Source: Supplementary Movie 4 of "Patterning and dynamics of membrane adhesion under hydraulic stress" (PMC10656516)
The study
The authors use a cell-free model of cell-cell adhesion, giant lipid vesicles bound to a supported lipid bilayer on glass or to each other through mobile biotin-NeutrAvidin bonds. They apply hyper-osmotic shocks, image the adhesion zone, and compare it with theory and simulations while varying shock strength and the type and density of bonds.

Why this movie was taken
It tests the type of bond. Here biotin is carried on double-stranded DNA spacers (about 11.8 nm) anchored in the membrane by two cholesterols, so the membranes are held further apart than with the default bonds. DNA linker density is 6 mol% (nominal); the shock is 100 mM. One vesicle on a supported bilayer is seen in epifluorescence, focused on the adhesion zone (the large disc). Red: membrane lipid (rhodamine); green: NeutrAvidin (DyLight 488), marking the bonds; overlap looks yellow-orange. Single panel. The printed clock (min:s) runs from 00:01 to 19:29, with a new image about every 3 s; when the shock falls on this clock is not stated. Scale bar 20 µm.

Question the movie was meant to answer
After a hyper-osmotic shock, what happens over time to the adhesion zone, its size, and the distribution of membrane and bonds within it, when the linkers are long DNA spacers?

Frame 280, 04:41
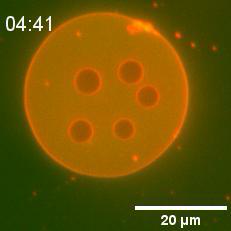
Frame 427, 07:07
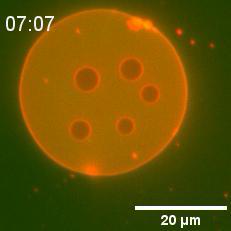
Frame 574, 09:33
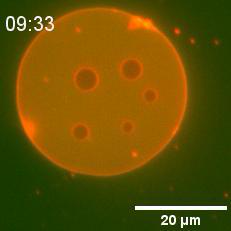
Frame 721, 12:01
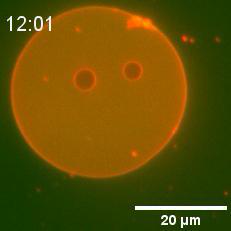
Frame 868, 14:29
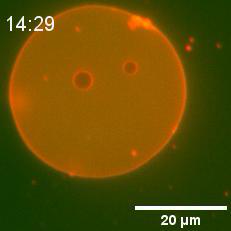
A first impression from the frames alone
The last blister appears anchored at one margin point for many minutes and closes onto it. Seen: measured against the steady lipid spot nearby, the blister's lower margin stays almost fixed from about 04:41, and clearly from 14:29, while the opposite margin retracts. The spot left at 18:53-19:29 lies at about that fixed margin, not at the blister's former centre. Inference: a bilayer particle, lipid fold or bond cluster pinned the peeling front, so closure is an anchored retraction rather than concentric shrinkage. Pinning could also lengthen the blister's life, which would complicate explaining survival by size and curvature alone. The notes guessed at pinning from the last few minutes; the fixed margin seems to go back much further.

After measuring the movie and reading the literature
Shrinking blisters often close against one fixed edge
In one vesicle, several of the water blisters trapped beneath it did not shrink evenly towards their middle: one edge stayed almost still while the opposite edge closed in, clearest in the last blister, though what holds the edge is not known.

Two tests the pinning claim needs are missing. The bilayer under the blisters was not imaged sharply beforehand, and there is no second movie of a DNA-linked vesicle. What follows concerns seven blisters in one vesicle.

The still edge is real. After the shock, water opens round blisters in the adhesion zone, which drain over about 19 minutes. I registered the movie to three bilayer particles present before the shock, agreeing to better than 0.3 px. In that frame the last blister's lower margin stays within 0.2 µm while the upper margin travels 3.4 µm. The centre moves as far as the radius shrinks, as for a circle staying tangent to a fixed point. The same anchor fits frames 21-600 and 869-1090, so the behaviour starts even earlier than reported. The final spot is 0.4-0.9 µm from that anchor.

The last blister is not unique. All seven that I could track close off-centre; five of seven fit one lifelong anchor to better than 0.5 px. One held one side and then the other, and one fits poorly.

Is this pinning or free migration? Anchors fitted to the first 60% of shrinkage predict the rest better than steady drift in four of five late blisters, clearly in three; the fifth fails. Fitted to the first 40%, the anchor wins clearly in only two. Random-direction walks rarely match the data, but swapped tracks fit fairly well. In the authors' pin-free simulation, 5 of 20 blisters also shrink one-sidedly by a rough measure. I therefore favour pinning at about 65%, with migration a serious rival.

What might hold the edge? One blister, S, has a NeutrAvidin-bright spot beside its still margin from frame 41 until after closure. The last blister has none: its spot flares at closure, then fades by half. It looks like a collapse remnant. Three others left nothing at their anchors. A point pin cannot be told from general edge hysteresis.

Pinning is not needed to explain survival: shorter-lived blisters are one-sided too, and closing order follows size at frame 281. Movie 1 is inconclusive.

The source paper attributes low blister mobility on supported bilayers to friction and pinning, and shows this vesicle as snapshots. Its mobility data show near-complete recovery for DNA linkers, and its area plot does not resolve margins. I found no mention of fixed margins. A coarsening theory for embryonic microlumens assumes fixed centres; pins between stacked bilayers are known in rupture. What remains new is modest: margin-resolved, one-sided healing in one vesicle, cause untested.

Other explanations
1. Free blisters migrating along pressure, tension or drainage gradients at about the shrink rate. For: swapped tracks fit fairly; 5 of 20 simulated blisters without pins are one-sided; Q, early T and one early blister fit a pin poorly. Against: P, S and T late held-out tests, differing directions. About 25-30%.

2. Contact-line hysteresis along an arc, with no discrete site. For: no visible pre-existing pin in 4 of 5. Against: the spot at S. A form of pinning, counted within the 65%; not separable from a point pin here.

3. Drift or registration error. Against: three particles agree to <0.3 px; still margins lie on different sides. <3%.

4. Compression blocks holding the edge. Against: the margin moves about 7 px in raw images and is steady only after registration. <3%.

5. P's spot pre-existed, hidden in the rim. Red before closure (6-19 units) is below the final 29, so an equally bright spot is unlikely; a dim or non-fluorescent defect is not excluded.

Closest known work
Nearest opened: PMC10656516 (source): general pinning and low blister mobility on supported bilayers. Left as new: the margin-resolved, one-sided closure.

PMC8445475 (opened): microlumen coarsening theory; assumes fixed centres, says asymmetric fluxes could move them but adhesive friction should hamper it, and cites no measurable movement in mouse. Here closure can lie about one radius from the centre.

PMC5102442 (opened): pinning sites between stacked bilayers seed ruptures and leave lipid threads; same kind of pin, different event.

PMC9240675 (opened): peeling of membranes with mobile bonds; keyword search found nothing on pinned fronts or blisters.

PMC4667246, PMC10269432, PMC9802364 (abstracts only): contact-line pinning, stick-slip and one-sided pinning of droplets; same geometry class, different system.

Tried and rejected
- Pre-closure spot at P's anchor: not found; red lower than elsewhere.
- Residual spots at T, R, Q anchors: none within about 4 px.
- Longer life through pinning: not supported.
- Single lifelong anchor for Q: fails.
- Common slide of the vesicle: directions differ.
- Pin predictable from the first 40% of shrinkage: clear for P and S only.
- Extending to all early blisters: only two new ones could be tracked, one for and one against a single anchor; S was also refitted there (sd 0.44).
- Simulation as a pin-free control: my first by-eye view was concentric; measurement showed 5 of 20 one-sided, so it is not a clean negative control.
- Movie 1 as replicate: too little shrinkage.
- Anchor sites before the shock: inspected with approximate markers, nothing evident, not measured.

